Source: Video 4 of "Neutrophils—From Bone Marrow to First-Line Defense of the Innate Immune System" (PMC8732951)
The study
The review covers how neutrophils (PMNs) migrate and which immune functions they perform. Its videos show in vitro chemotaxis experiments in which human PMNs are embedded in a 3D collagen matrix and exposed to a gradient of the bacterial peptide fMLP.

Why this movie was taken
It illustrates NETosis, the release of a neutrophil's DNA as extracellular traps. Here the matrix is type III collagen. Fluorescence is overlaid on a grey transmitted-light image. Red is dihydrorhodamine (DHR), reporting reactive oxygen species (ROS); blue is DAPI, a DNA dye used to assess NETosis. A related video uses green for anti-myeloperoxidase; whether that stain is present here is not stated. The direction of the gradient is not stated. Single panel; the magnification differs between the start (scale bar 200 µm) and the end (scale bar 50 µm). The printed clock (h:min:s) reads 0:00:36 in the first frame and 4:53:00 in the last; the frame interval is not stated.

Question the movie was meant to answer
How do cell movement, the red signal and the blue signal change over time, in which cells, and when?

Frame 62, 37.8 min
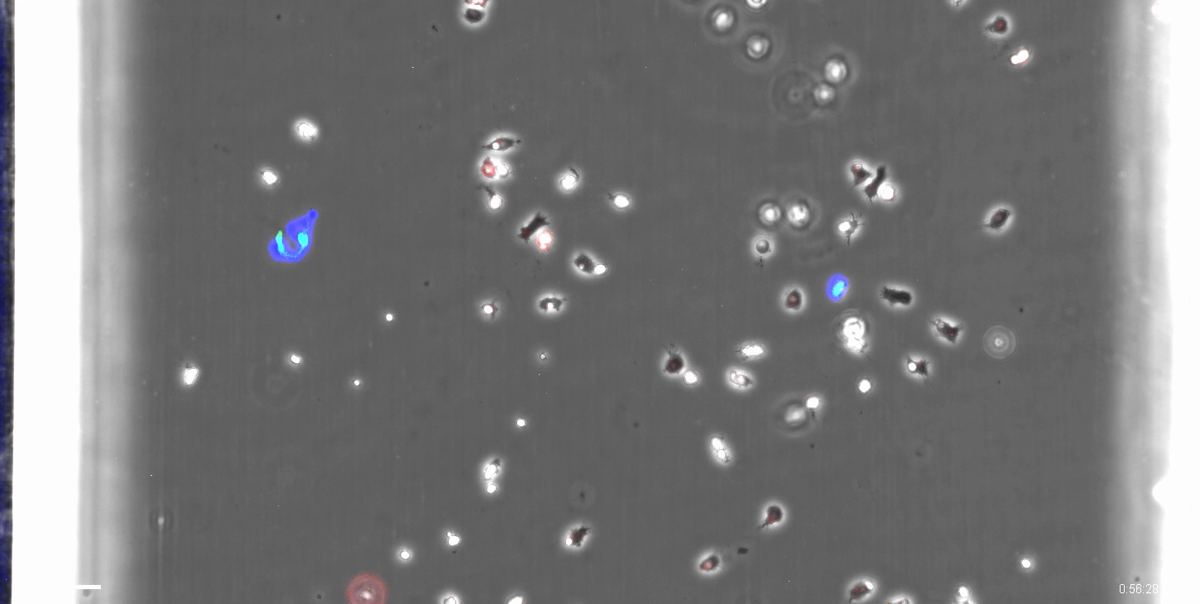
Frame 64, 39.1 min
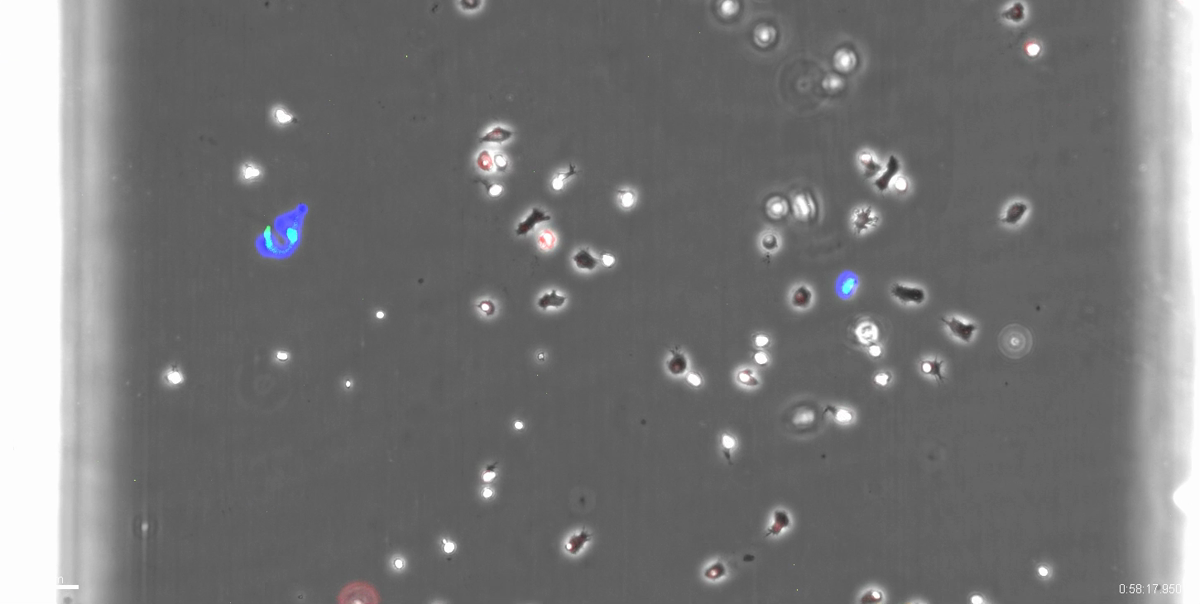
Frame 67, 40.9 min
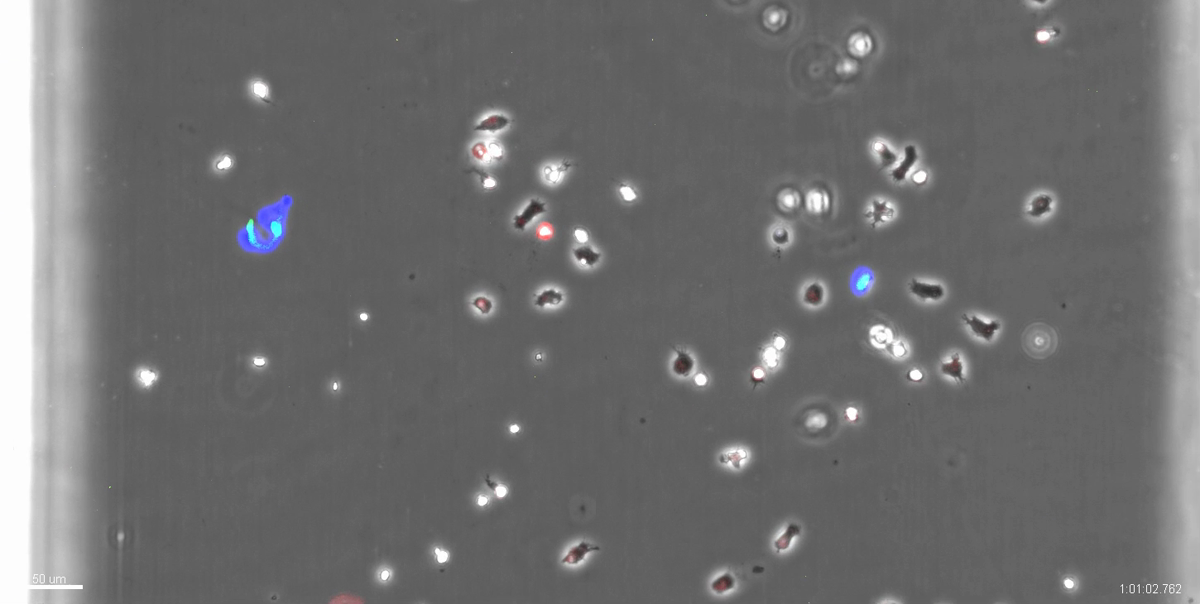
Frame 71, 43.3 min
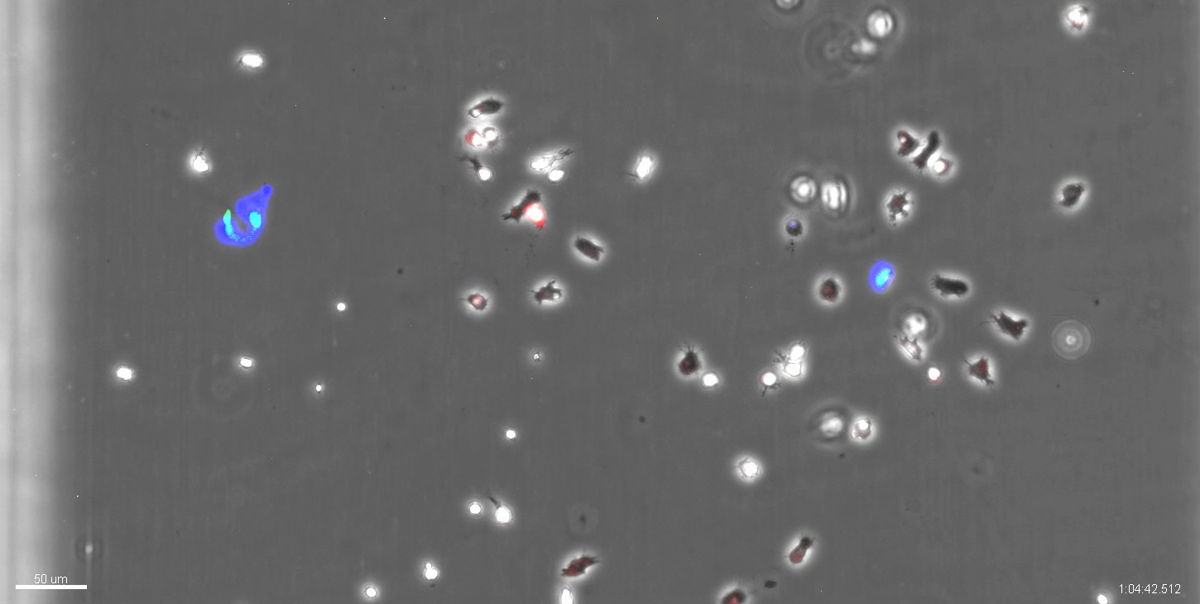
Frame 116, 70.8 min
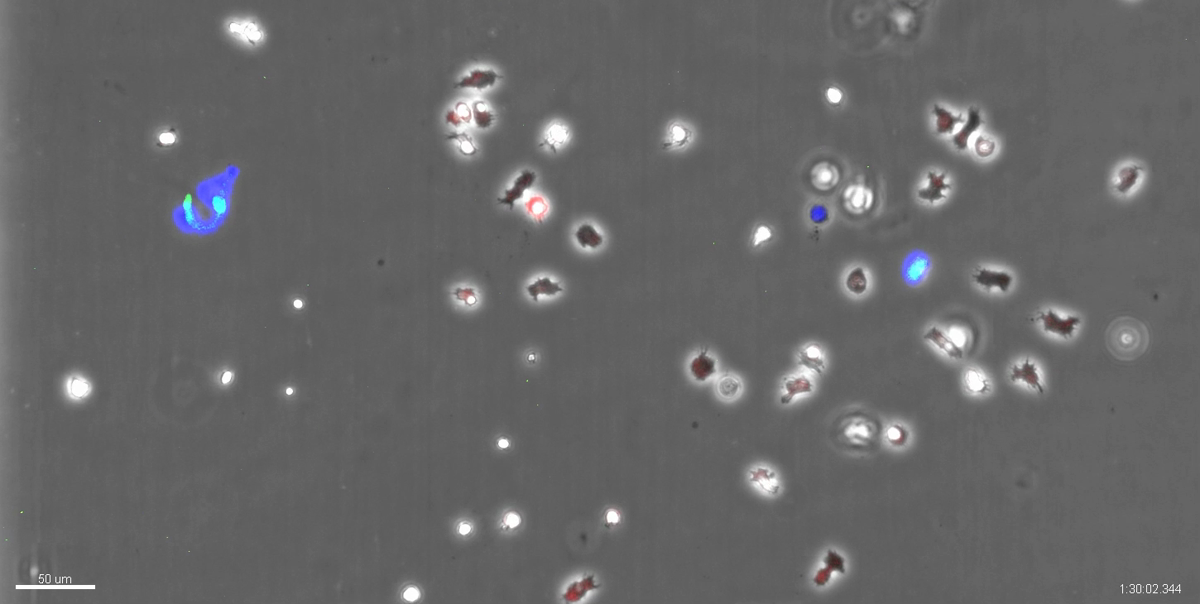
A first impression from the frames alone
Acquisition cadence changes at about 1:05, just as travel collapses and before the death wave. The printed clocks give about 55 s per frame up to 1:04:42 (frames 1, 14, 28, 39, 67, 71), then about 33–35 s per frame (1:11:38 at frame 83, 1:30:02 at frame 116), continuing to the end. The switch falls near frame 71. From 1:06 the share of travelling cells falls from about a sixth to one in twenty, DHR area rises to about 1:26, and DAPI gains become common from 1:34. If every frame carries fluorescence excitation, light dose per minute rose by roughly 60% at that point. Light can oxidise DHR directly and harm neutrophils, so part of the motility-ROS-death order could be light-driven. Coincidence is possible, and the notes did not consider it.

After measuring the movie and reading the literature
Timing jump comes from video rendering, not microscope
The movie clock switches from 55-second to 33-second steps at about 1:05, but the images underneath keep one spacing of about 37 seconds and the digital zoom changes at the same frame, so the jump looks like video editing and gives no evidence that the cells received more light per minute.

Tests that would settle whether light drove these cells (raw timestamps, exposure settings, an unlit well) cannot be run here. What can be tested is whether the clock jump means faster acquisition. It does not appear to.

The worry was that neutrophils were imaged more often from about 1:05, so extra light stopped them, raised the red ROS signal and killed them. The printed clock does change: 54.94 s per frame to frame 71, one step of 47.78 s, then 33.46 s. Three measurements point to the exported animation instead. First, digital zoom brakes at the same place, from nearly 2 % per frame to 0.27 %. Second, source images repeat only afterwards: 0 of 71 pairs before against 17 of 188 in the next stretch, and 34 of 36 positions of a regular 11.3-frame comb overall, giving one new image per 36.7 s. Third, before the change cell motion alternates small and large in 34 of 34 steps, as if stepping two images, then one: 54.94/1.5 = 36.6 s. Both halves draw on nearly the same spacing.

Some numbers fit imperfectly. The two spacings differ by 0.2 %, seven repeat-like pairs lie off the comb, and displacement alternates 1.4:1, not 2:1. A hidden cadence change masked by an averaged clock remains possible, but then the clock is no evidence for it.

Video 2 is a second export of the same recording: in 4 of 5 tested frames it matches Video 4 within 30 s of clock time, the fifth being too static to tell, and its clock is uniform. In that fixed view, movement falls from a peak near 15 min, with 76-85 % of the fall complete by 64 min, and then flattens. The red signal does steepen close to the switch, with a best bend at about 60 min; that is before it, but only by about 5 min. It peaks near 88 min and disappears.

The order of migration, ROS, then DNA staining is described in the review (Figure 7), and the same laboratory reports it with a stated 30 s interval. Light can induce NETosis and UV can oxidise DHR; this movie neither supports nor excludes a steady contribution.

Two practical points. Speeds per frame must not be compared across frame 71, because playback differs 1.64-fold. And Videos 2 and 4, described as type I and type III collagen, show the same cells, so at least one description appears wrong. The clock observation is real; the acquisition and light readings are not supported.

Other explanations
1. True acquisition switch raising light dose about 60 % (about 1 %). Needs a distinct image per output frame on both sides; contradicted by repeats after frame 72 and alternating one/two-image steps before it. Motility began falling around 15 min and was mostly down by 64 min.
2. Hidden cadence change with a clock computed from image number and mean interval (about 3 %). Not excludable without metadata, but then the printed clock is no evidence for it. Change per source image shows no abrupt break beyond its ongoing fall.
3. Constant illumination contributes to arrest, DHR or death throughout (perhaps 10-25 % for some contribution; separate from the finding, untested). UVA and blue light induce NETosis from 70 J/cm2 (375 nm) and 107 J/cm2 (470 nm); UV oxidises DHR directly. No dose is given here.
4. Ordinary time course after fMLP (favoured for the biology, not proved by this movie): migration falls, then ROS, then NETosis. Against an easy fit: for type III collagen the group's mean ROS maximum is about 100 min earlier than the 148 min of type I, i.e. about 48 min from gel contact, whereas DHR here peaks near 88 min on the movie clock.
5. Codec effect (under 2 %). Refresh bursts recur every 12 frames (84-85, 96-97, 108-109, 120-121), distinct from the 11.3-frame repeats, and do not explain the zoom change.

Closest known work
Nearest: PMC8589351 (opened, passages; same group): fixed 30 s cycles, 720 images in 6 h, Imaris; track lengths fall over successive 30-min windows in all gels. Same assay and decline; no cadence change in the passages read. Nothing biological is left as new here; only the playback artefact of this file.
PMC7448108 (opened, passages): 30 s intervals for 4.5 h; displacement declines with time, ROS rises once chemotaxis ceases. Same order.
PMC6823194 (opened, passages): UVA and blue light induce NETosis dose-dependently. Deliberate, measured dose; differs.
PMC5368967 (opened, passages): UV oxidises DHR123 directly, though microscopy of neutrophils is judged reliable.
PMC8718804 (opened, passages): blue light alters PC3 motility by intensity rather than total dose; different cell type, cuts against an argument from frame interval alone.
PMC10051944 and PMC10282603: abstracts in search only.

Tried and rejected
A floor or round model of the clock predicted repeats every 11.56 frames; the observed period is 11.3, and the 11.557 comb fits badly (7 hits). Strict registration lost most repeats between frames 253 and 434; a looser test recovered them with off-comb hits. Counting only strict repeats gave 493 source images, an overcount; repeat-rate arithmetic gives about 477. SIFT was unavailable, so scale search plus cross-correlation was used. Checks returned no output and were replaced; checks failed part-way. Whether Video 3 is also the same recording was only looked at by eye.

